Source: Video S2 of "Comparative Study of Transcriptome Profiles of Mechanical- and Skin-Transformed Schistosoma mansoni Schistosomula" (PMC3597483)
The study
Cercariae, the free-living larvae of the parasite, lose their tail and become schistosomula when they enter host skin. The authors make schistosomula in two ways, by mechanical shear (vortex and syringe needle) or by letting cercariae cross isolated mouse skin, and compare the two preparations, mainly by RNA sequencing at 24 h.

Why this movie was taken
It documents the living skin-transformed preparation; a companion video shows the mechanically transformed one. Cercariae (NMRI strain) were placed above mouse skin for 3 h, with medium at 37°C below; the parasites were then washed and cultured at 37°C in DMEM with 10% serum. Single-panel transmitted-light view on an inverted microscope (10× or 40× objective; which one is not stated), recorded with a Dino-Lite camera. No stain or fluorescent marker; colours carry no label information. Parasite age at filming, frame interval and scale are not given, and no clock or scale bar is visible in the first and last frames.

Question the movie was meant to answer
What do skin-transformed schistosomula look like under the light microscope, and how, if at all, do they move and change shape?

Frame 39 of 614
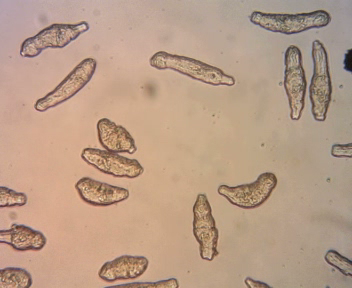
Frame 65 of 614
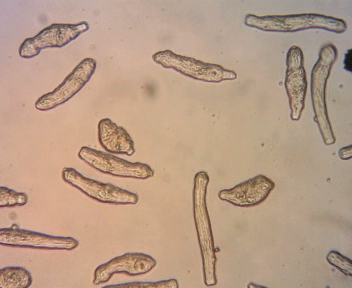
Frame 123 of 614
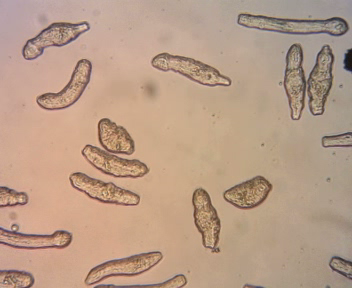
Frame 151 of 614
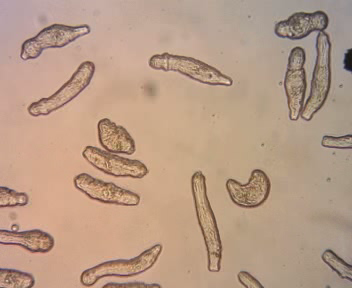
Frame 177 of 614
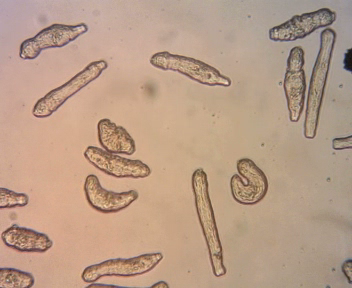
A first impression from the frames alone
Head shape seems to predict the next stroke: a pointed snout before lengthening, a rounded knob before shortening. Seen: in the right-hand paired larva a pointed or capped head end appears on a short or intermediate body and a long rod follows (39 then 53; 140 then 151-175; 245 then 263; 473 then 490; 543 then 555-560). It is pointed again at 613. The larva below centre does the same at 39 then 53. A knobbed head on a long body is followed by shortening in the right-hand larva (65-70 then 88; 508 then 525; 583 then 595), and in the upper-right and lower-left larvae (123 then 140-158; 455 then 471-505 for the lower-left). The notes describe snouts and knobs as separate events, not as a switch. Exception: the central larva keeps its knob through most of 235-298 and 583-613 without a prompt full wave. Inference: the head organ or oral sucker musculature may be the initiating region, with protrusion starting circular contraction and withdrawal starting longitudinal contraction. The simpler alternative is that the head is just the first segment to show a body-wide state.

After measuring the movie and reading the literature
Head shape is not a proven stroke trigger
In one well-tracked young blood-fluke larva most lengthening and shortening strokes moved from front to rear, but when the head was scored with the body hidden, in five larvae, its shape did not predict the next stroke.

The first reader proposed that head shape tells which way a schistosome larva will move next: a pointed snout before lengthening, a rounded knob before shortening. The decisive test, scoring heads with the body hidden, came out against this. Among 96 shuffled crops from five larvae, snouts were followed within 60 frames by lengthening 12 times and shortening 6, knobs 13 and 5, and the score did not improve on body length (p 0.33, n = 56). The sample is small and I was the only scorer. Removing or blocking the head could not be done.

An automatic measure gave a mixed answer. Over all frames head shape added nothing to length plus recent change (0.922 without, 0.911 with, 16-frame horizon). In quiet frames it added a little at all four horizons, for example 0.907 to 0.940, above shifted controls. Part of that measure reaches into the front trunk, so it does not single out the head.

The sequences themselves are real: in two larvae snouts come before rods and knobs before shortening at the frames listed. But snouts and knobs can also be held without a prompt stroke.

Measuring width along the body suggests why. In the larva below centre the front trunk changed before the middle in 10 of 12 strokes and before the rear in 9 of 11; in a shortening, front, middle and rear reached half-change at frames 83, 99 and 107. Across five larvae, front led middle in 20 of 26 measurable strokes, with 3 ties and 3 reversals. Front led rear in only 13 of 22, with 7 reversals, and in none of 4 in the central larva, although by eye its contraction at 301-313 has a swollen front and thin rear. So a front-to-rear wave is counted in one larva; front-first starting is more general. Head width itself hardly leads the body. In Video S1 one larva shows snout, knobbed rod and front thickening by eye; automatic tracks there failed, and one could be contrary.

My reading is that snout and knob are mostly the head's part of a shape change that often starts in the front trunk. Muscle layers, nerve control and any trigger in the head are untested. The source paper, in the passages and figure I read, says only that the preparations look alike. The nearest paper, PMC3894222, describes the same shortening and elongation and the muscles. What remains new is small: front-first order in a few larvae. Faster films of separate larvae, with the head blocked, would settle the cause.

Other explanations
1. The head starts or selects the stroke. For: listed sequences; gain in quiet frames at 4 of 4 horizons, above shifted controls. Against: no gain over all frames at 3 of 4 horizons (0.001 at the fourth); blind score no better than chance; held snouts and knobs. About 0.15; needs ablation.
2. Head shape just reads out body length, with no reliable order along the body. For: length alone predicts direction (AUC 0.74-0.93); knob index follows length; mixed front-to-rear order outside one larva. Against: front-to-middle lead in 20 of 26. About 0.2.
3. Segmentation or video artefact as the whole account. For: several corrupted tracks, coarse timing. Against: sequences visible in raw frames of both movies. Below 0.02.

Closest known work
Nearest: PMC3894222 (passages opened). Same: schistosomula repeatedly shorten and elongate, by longitudinal and circular body-wall muscle; length changes counted per minute. Differs: no order along the body and no head shape before a stroke in the passages read. Left as new: front-first order, counted front-to-rear in one larva, and a blind test of head shape that failed.
Also opened in part: PMC3409125, larvae elongate then round up with little displacement, area-based motility; PMC7752906, rate and frequency of length contraction; PMC8089482, larvae must narrow and elongate in lung capillaries; PMC2442878, crawling mentioned only. Not opened, search abstract only: PMC3616270, travelling muscle waves in fly larvae. All ten searches were used; older parasitology is poorly covered.

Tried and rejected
First segmentation of the paired larvae merged animals and was replaced. Head ends were assigned from knob, snout and square notched rear, without an independent marker; the left larva's was reversed after seeing its kymograph, so its direction is not independent. Without the left larva, front before middle is 18 of 22 and front before rear 11 of 19. The upper-right larva has one, edge-affected, event. The example times quoted were chosen after the fact; the counts use every detected event, including slow and badly outlined ones. Automatic snout ratio is weak (AUC 0.39-0.63 alone). Automatic Video S1 tracks unusable.

